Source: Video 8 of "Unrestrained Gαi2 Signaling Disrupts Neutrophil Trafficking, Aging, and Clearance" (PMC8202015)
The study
The authors use mice with a knock-in mutation, G184S, that stops RGS proteins from binding the G-protein subunit Gαi2. Irradiated mice receive wild-type (WT) or G184S bone marrow, and neutrophil behaviour is compared in several organs.

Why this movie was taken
It is part of the liver inflammation experiments. Mice received concanavalin A (ConA, 2.5 mg/kg, intravenous) and the exposed liver of the anaesthetised animal was filmed by confocal intravital microscopy about 3 h later. Left panel: WT marrow + ConA; right panel: G184S marrow + ConA. Injected antibodies mark neutrophils (anti-Gr-1, green), platelets (anti-GPIbβ, red) and the liver sinusoids (anti-CD31, violet). Scale bars 30 µm. Each panel has its own clock: the left runs from 0 to about 30 min; the right ends at a printed 0:00:30, so its time scale is uncertain. Stacks were routinely taken every 20–40 s.

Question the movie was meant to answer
How do neutrophils and platelets behave and interact in the liver sinusoids after ConA, and does this differ between the two kinds of mice?

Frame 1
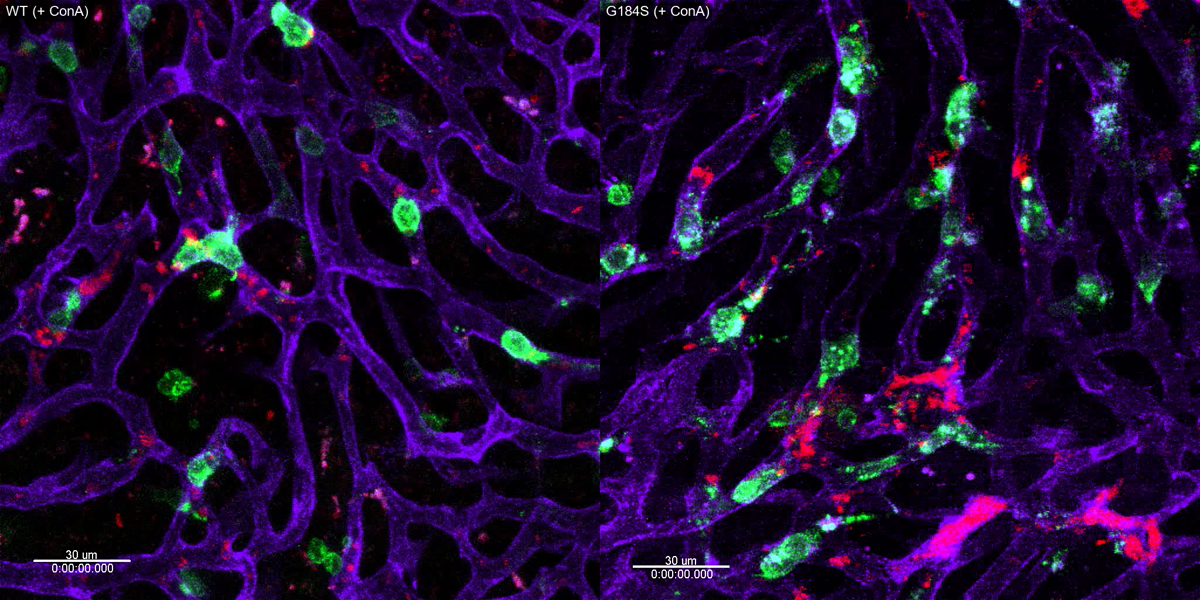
Liver sinusoids are narrow, low-pressure capillaries that carry blood between plates of hepatocytes, here the unlabelled dark spaces inside the CD31-marked network. Neutrophils nearly fill these channels, so they can lodge, crawl and meet platelets there. ConA is known to bind sinusoidal cells and activate T cells and Kupffer cells, and the resulting cytokines and chemokines recruit neutrophils. Chemoattractant receptors signal largely through Gαi2, and RGS proteins normally shut it off by speeding GTP hydrolysis. G184S escapes that brake, so the movie asks whether prolonged signalling alters neutrophil arrest, crawling and platelet contact. Donor marrow also makes the platelets, so they carry the mutation too, while the endothelium remains largely host-derived.

About three hours after ConA, both livers already hold neutrophils, but the G184S field is more crowded, with many cells stretched to fit the vessel. Their Gr-1 signal is often speckled, with small positive fragments nearby, perhaps from membrane shedding or cell damage. WT platelets are mostly single or in small clusters, a few touching neutrophils. In G184S, platelets form large aggregates occupying whole sinusoid segments, some beside neutrophils, suggesting microthrombi that could obstruct flow. One frame cannot show whether cells are arrested or crawling, and these are single fields.

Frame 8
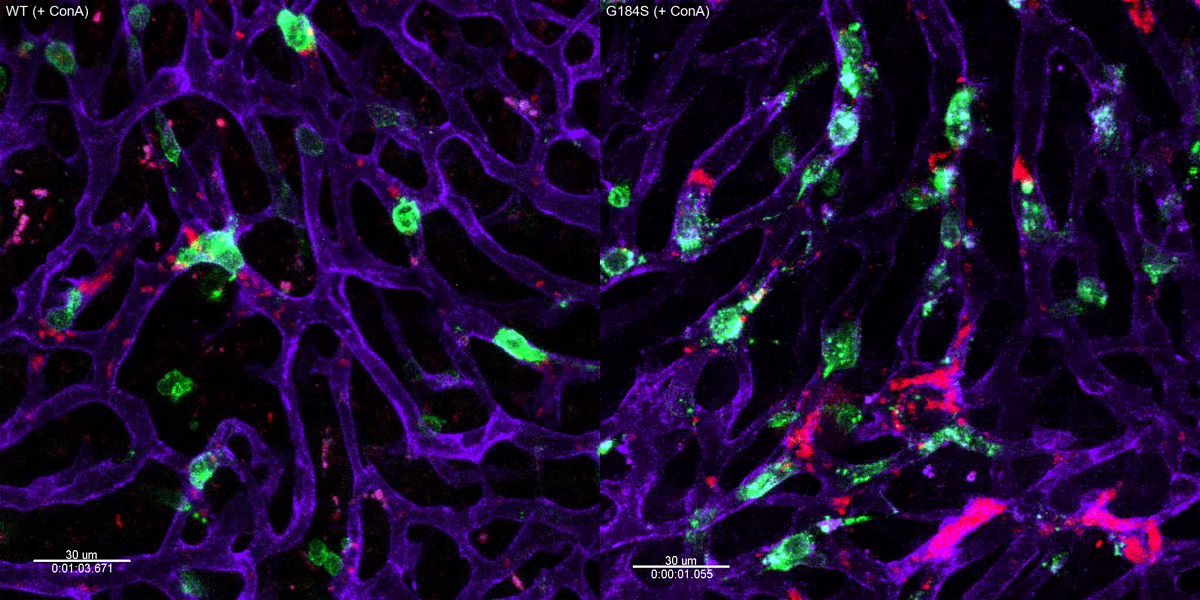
Most neutrophils in both livers are lodged but still active, with their shapes changing more than their positions. In the WT liver over one minute, a neutrophil in a sinusoid elongates and its front advances a couple of micrometres, with platelets at its opposite end. In other inflamed vessels, platelets often bind PSGL-1 on the neutrophil rear, which could be the link here.

In the G184S liver, one neutrophil has moved roughly 5 µm along its sinusoid, drawing a thin tail behind it, while another above an aggregate narrows its process. Actin protrusion and myosin contraction probably drive these changes, so the mutation has not abolished movement; most neighbours barely shift. The large platelet aggregates keep their place and outline, which fits adherent clots better than passing clumps, though flow itself is not measured. Because this panel shows essentially one update, its printed second is not a usable time, and crawling speeds cannot yet be compared.

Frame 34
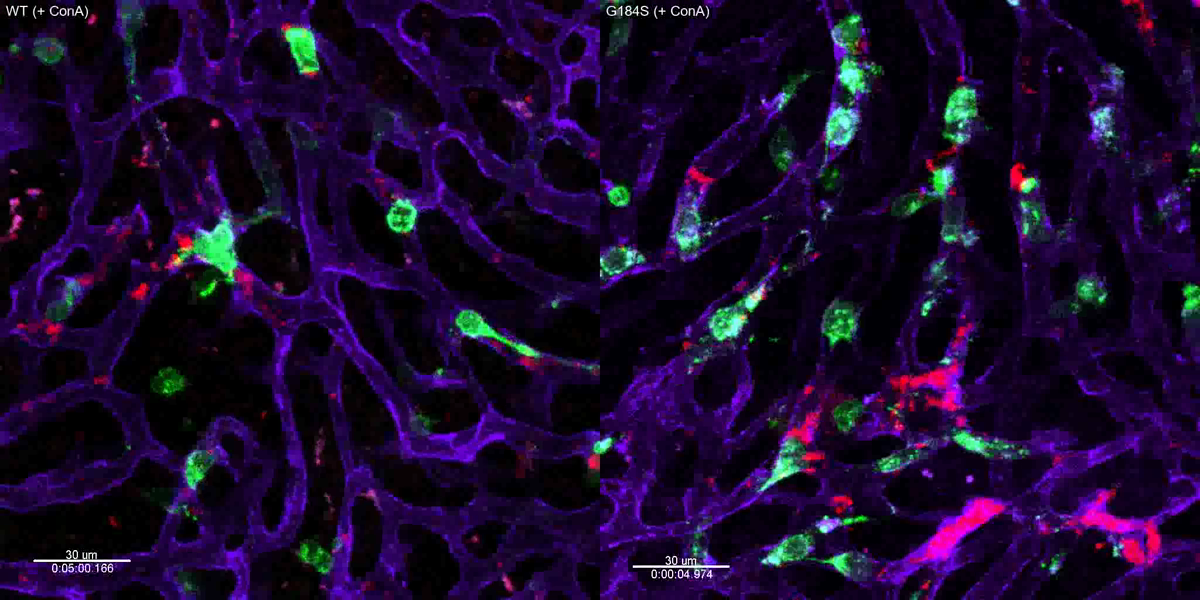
Some neutrophils in both livers are now clearly crawling inside the sinusoids. In WT, the neutrophil with platelets at its rear advances about 14 µm, slowly at first and then more than half of that in the last 40 s or so. Its rounded body pulls away while its tail stretches into a thin strand beside the platelets. Probably actin pushes the front while adhesion holds the rear until myosin can detach it; a platelet tether might add to the hold.

In G184S, one neutrophil crawls at least 10 µm to the edge of the field, another joins a file of neutrophils in one sinusoid, and a third draws up against a platelet aggregate, tapering behind. The one above that aggregate draws in its process and backs about 9 µm away. The mutant cells can therefore polarise and move, but many stay lodged. The largest aggregates persist, while smaller ones change shape. WT platelet clusters rearrange more and stay small.

The G184S clock advances one second with each new scan, so it counts scans rather than time. At the routine 20–40 s per stack, each printed second would be 20–40 s, and speeds remain unsafe to compare.

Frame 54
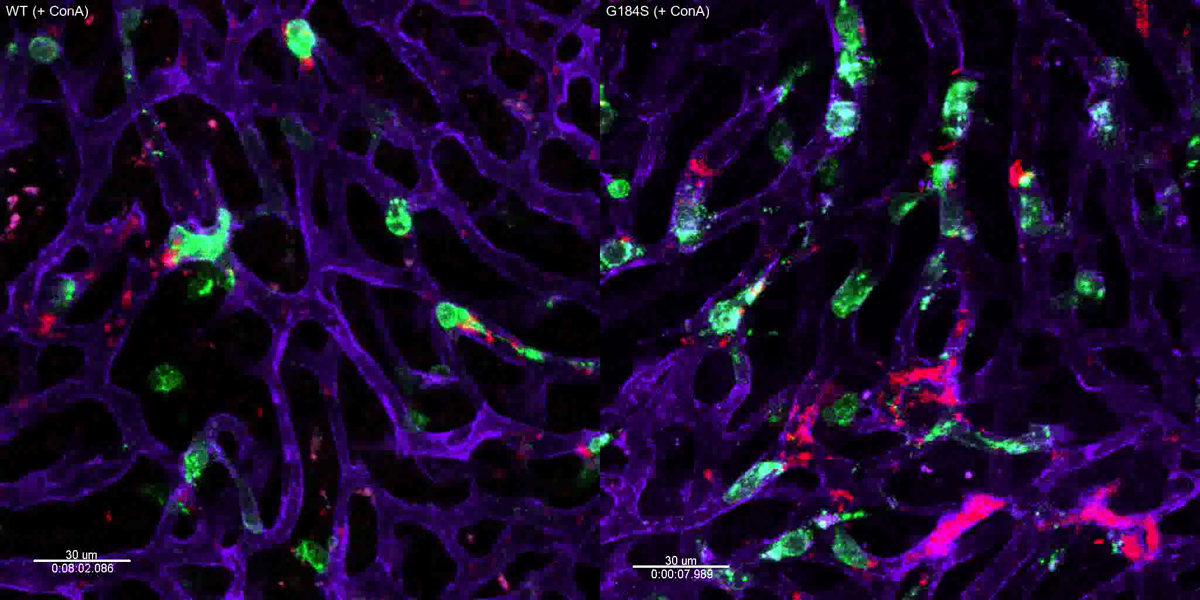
Neutrophils can now be seen leaving platelet-rich sites as well as stopping at them. In G184S, the neutrophil beside the platelet aggregate retracts its tapered tip, becomes blunt, then slides about 11 µm out along the sinusoid in that same direction, mostly late in the interval. The end I called its rear has therefore become its front, or already was. The platelets stay behind as looser strands, so this contact was reversible. The rounded neighbour that was already backing away elongates and crawls about 8 µm further, in roughly the opposite direction but in another sinusoid, so local cues or differences in flow between vessels could each set direction.

In WT, the tailed neutrophil advances only about 6 µm, and platelets now line its strand, which still has a Gr-1-positive swelling. The tail has not visibly come free, so adhesion or platelet tethering may be slowing it. Another WT neutrophil spreads into a lobed shape against platelets without travelling far.

The largest G184S aggregates again hold firm, while the smaller central one becomes patchier, perhaps remodelling or shedding platelets.

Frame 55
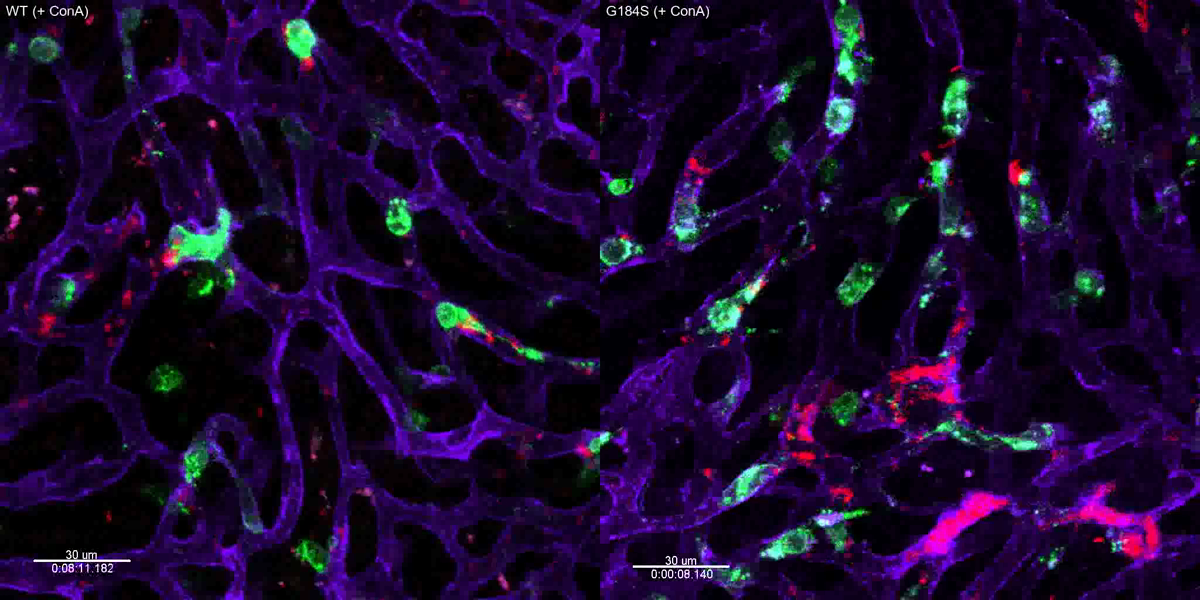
The G184S neutrophils keep crawling in short steps. The one that left the platelet aggregate slides another 2 µm or so along its sinusoid, and its trailing end narrows as the gap behind it widens. The elongated neutrophil heading the opposite way gains about 3 µm. Both keep their direction, as expected of polarised cells whose actin-rich front and myosin-rich rear persist from one step to the next. Signalling through the RGS-resistant Gαi2 evidently still allows that stability here.

Beneath the central aggregate, a neutrophil's rounded part flattens into a thin strand leading away from the platelets, probably contents flowing forward while adhesion holds the rear. The largest aggregates hold their place, and the central one changes only in texture.

The WT cells and platelets look unchanged, but that panel probably repeats the same scan, so their stillness says nothing about arrest and the two genotypes cannot be compared over this step.

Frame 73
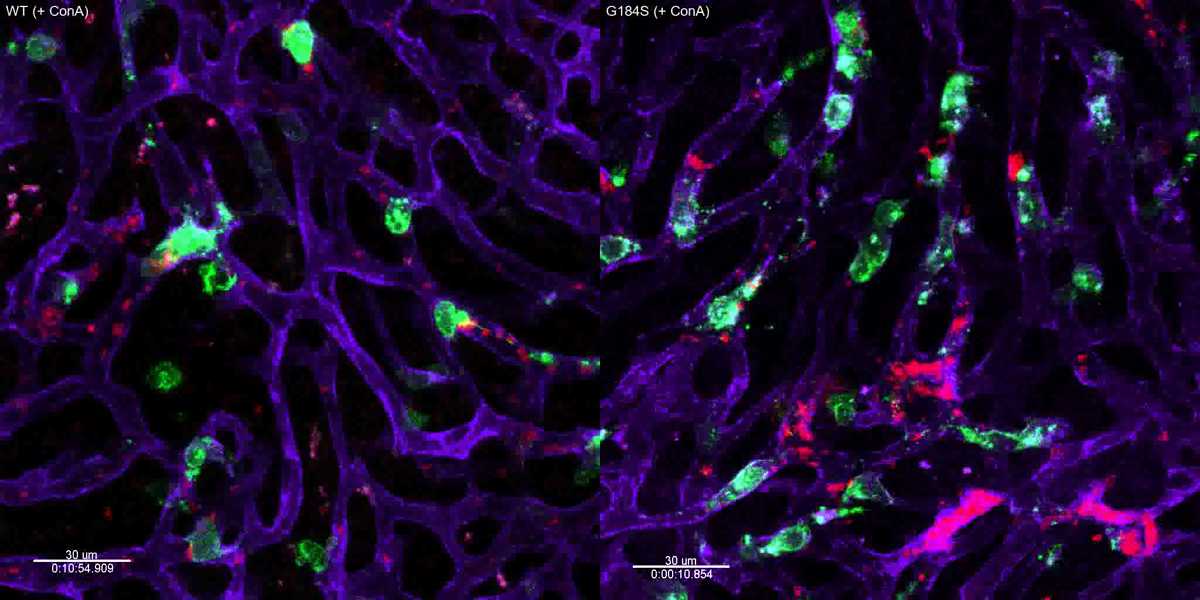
The WT liver now shows that its neutrophils can crawl quickly when the path allows. One weakly Gr-1-positive cell travels roughly 25 µm in about two minutes, reshaping around a sinusoid bend, then rounds up and halts with platelets at its edge. The pause may be chemokine- or platelet-driven. The tailed WT neutrophil makes no headway: Gr-1 fades from its strand while platelets and a separate Gr-1 swelling remain behind. The tail has probably thinned or torn, leaving membrane adherent.

In G184S, one neutrophil elongates and crawls about 8 µm up against a neighbour, forming a short file. Another appears to slip past a Gr-1-positive strip early on, then spreads into an angular shape beside platelets, although entry from another depth is possible. The strand beneath the central aggregate shortens from its platelet side, supporting rear release. The largest aggregates stay fixed, so mutant neutrophils keep rearranging around stable platelet masses.

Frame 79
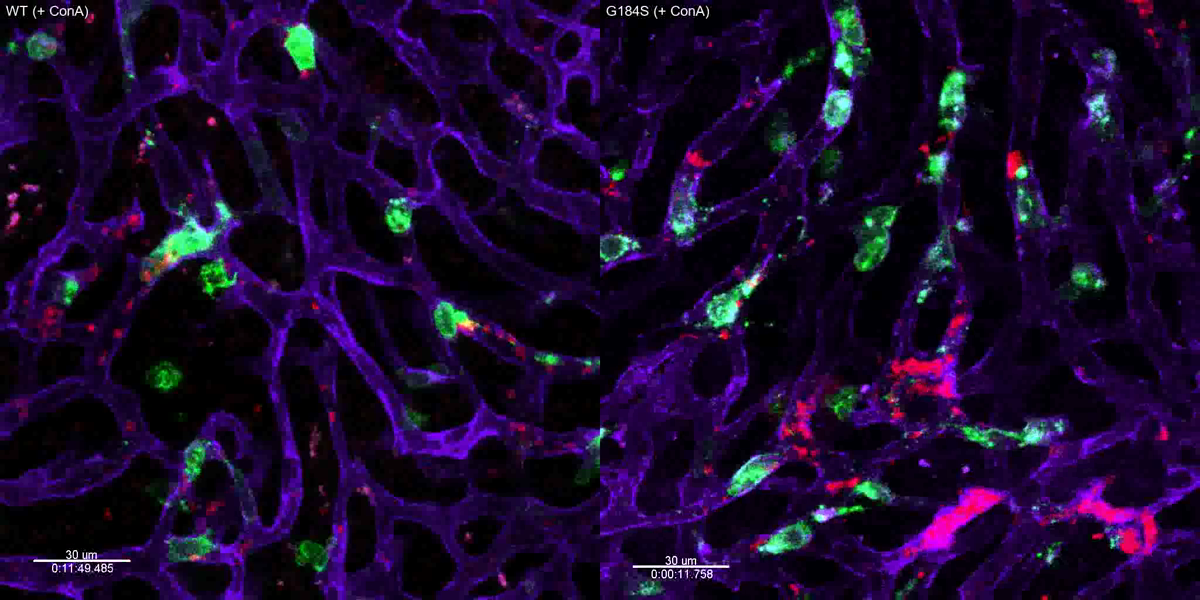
The WT neutrophil that had rounded up after its fast crawl was only pausing. It holds for roughly the first half minute, then flattens across its sinusoid and shifts about 5 µm, so its arrest was reversible despite the nearby platelets. A weakly Gr-1-positive strand lengthens from its neighbour along the curved sinusoid to more than 20 µm, perhaps a drawn-out process or another thin cell entering the imaged depth. The tailed WT neutrophil still makes no headway, with platelets and the separate Gr-1 swelling behind it.

In G184S, the neutrophil that had spread beside platelets contracts into a compact, tapered shape while staying close to them, suggesting that spreading reversed without detachment. The long neutrophil near the central platelet masses draws in its far end by several micrometres while its other end advances less, consistent with myosin-driven rear retraction. The large aggregates stay fixed. These G184S changes arrive in one update, so their speed remains unknown.

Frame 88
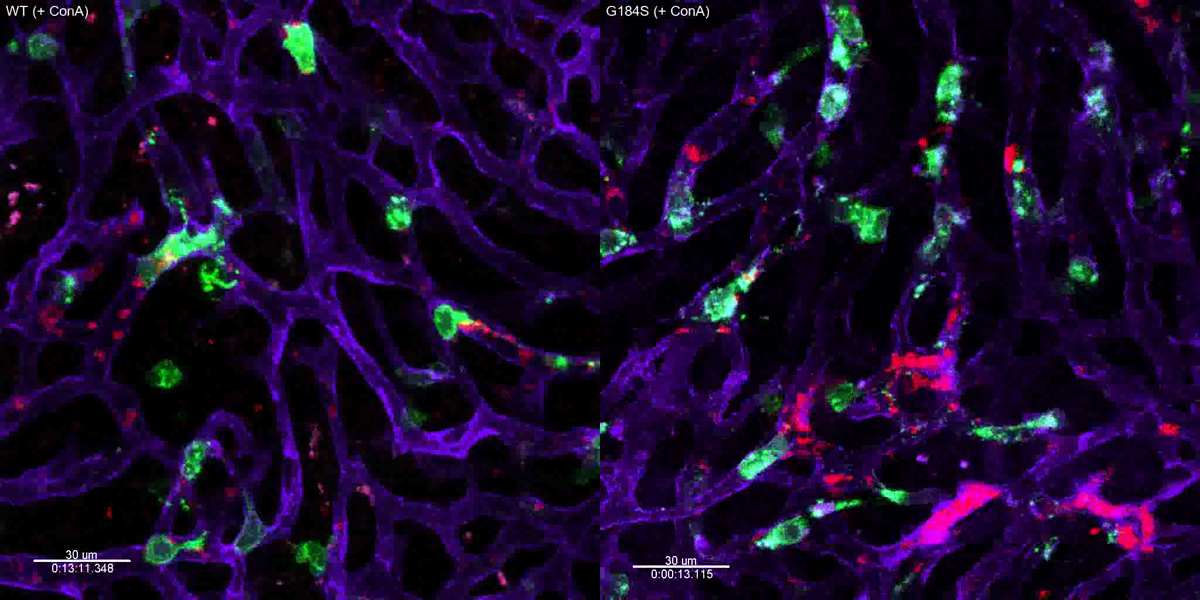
Neutrophils are moving in both directions relative to platelets, and in WT the thin strand resolves into a cell. Its weak Gr-1 signal gathers into a wedge at the bottom of the sinusoid loop, with a tapering tail behind. I now read it as a separate neutrophil crawling round the bend rather than its neighbour's process. The fast-crawling WT neutrophil changes early, within roughly the first half minute: its body rounds up several micrometres farther along while a Gr-1-positive tail stays behind, then it largely holds. Local adhesion probably releases after the body has moved. The tailed WT neutrophil still makes no headway.

In G184S, the neutrophil that left the central platelet mass around printed 0:07 turns back and advances about 6 µm toward it, its dimmer end reaching the edge, while another narrows and moves about 6 µm away from a small cluster. The two neutrophils that had formed a short file press together into one broad outline, about as large as both. The large aggregates hold firm, so platelets are not uniformly trapping mutant neutrophils.

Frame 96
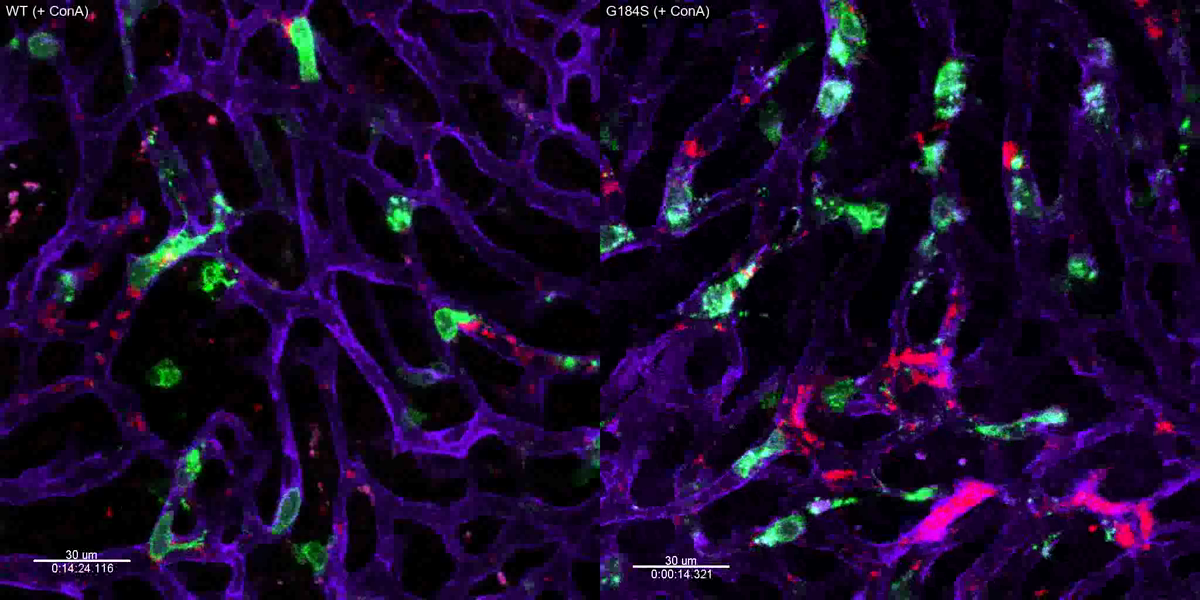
The WT liver shows that a neutrophil can steer actively through a junction. The weakly Gr-1-positive cell pauses as a wedge for about half a minute, then bends through the junction and crawls up the neighbouring sinusoid, about 14 µm in roughly 55 s, rounding into a compact oval. This confirms it is a separate cell; the sharp turn at this pace fits adhesive crawling better than being swept by blood. The earlier fast crawler elongates up a side branch while its tail stays behind, and another neutrophil stretches into a rod with platelets at its rear. The tailed neutrophil remains stalled.

In G184S, the neutrophil that left the small platelet cluster advances another 8–9 µm, drawing a thin strand behind it and nearly reaching a large, stable aggregate. From the pair pressed together, a dim process extends sideways toward a neighbouring sinusoid while the bright body stays in place; one higher up shortens and rounds. The central aggregate beside a lodged neutrophil becomes more curved, probably remodelling. Mutant neutrophils thus move between platelet masses, perhaps by chance or toward platelet-derived cues.

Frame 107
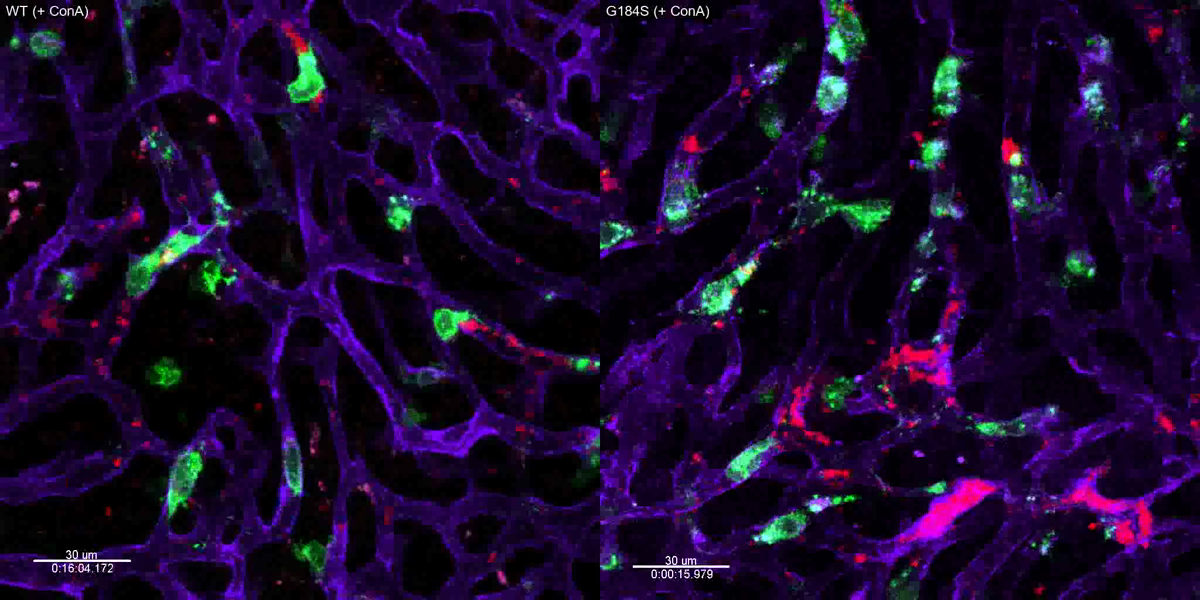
Three WT neutrophils complete crawling steps, while platelets hold some cells no more than briefly. The rod-shaped cell advances its front about 7 µm. Platelets gather at that leading end about midway through, yet it then spreads into a broad foot at the junction, probably actin-driven, while its rear slides forward and drags or leaves a string of platelets. Contact at both ends therefore did not arrest it. The fast crawler climbs its sinusoid and meets the neutrophil lodged near the loop, their outlines joining into one about as large as both. Small Gr-1-positive specks stay where its tail lay, so part of that tail was probably shed. The cell that turned the junction elongates and crawls roughly 13 µm further up its sinusoid, mostly in the last minute. The tailed neutrophil stays stalled.

In G184S, the pair's sideways process lengthens while its bright body fans out. The neutrophil that had returned to the central platelets draws back about 4 µm. Only a small Gr-1-positive tip remains visible beside the large aggregate, so that neutrophil has contracted or slipped out of depth. The largest aggregates stay fixed; most mutant neutrophils reshape in place.

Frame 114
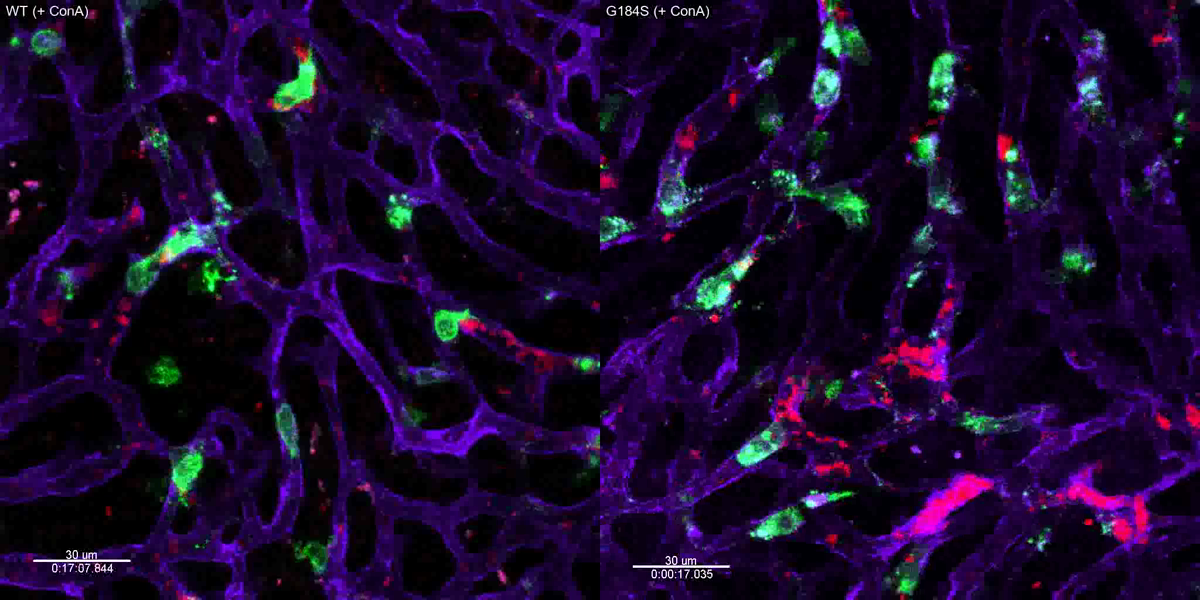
The turning WT neutrophil keeps crawling the same way up its sinusoid, about 10–12 µm, mostly between two successive scans, before it nearly pauses. Such stop-and-go crawling fits cycles of adhesion and release, with actin pushing the front and myosin freeing the rear. The earlier fast crawler and the neutrophil it reached still share one outline, whose lower end draws up by about 7 µm, so the two now overlap more closely. The former rod bends its broad foot further into the junction, despite platelets at its rear and edges. The tailed neutrophil remains stalled, while platelets keep collecting in the sinusoid behind it, covering about 40 µm², roughly three times more than at 5:00.

In G184S, the sideways process thins to a neck ending in Gr-1-positive speckles, perhaps shed membrane or another cell at the junction. The fan-shaped body stays behind and draws its far side in by about 5 µm, following the process. The neutrophil near the central platelets turns again and advances about 5 µm toward them, while one touching a large mass shrinks or leaves the imaged depth. The large aggregates stay anchored, though smaller parts look patchier, probably from remodelling.

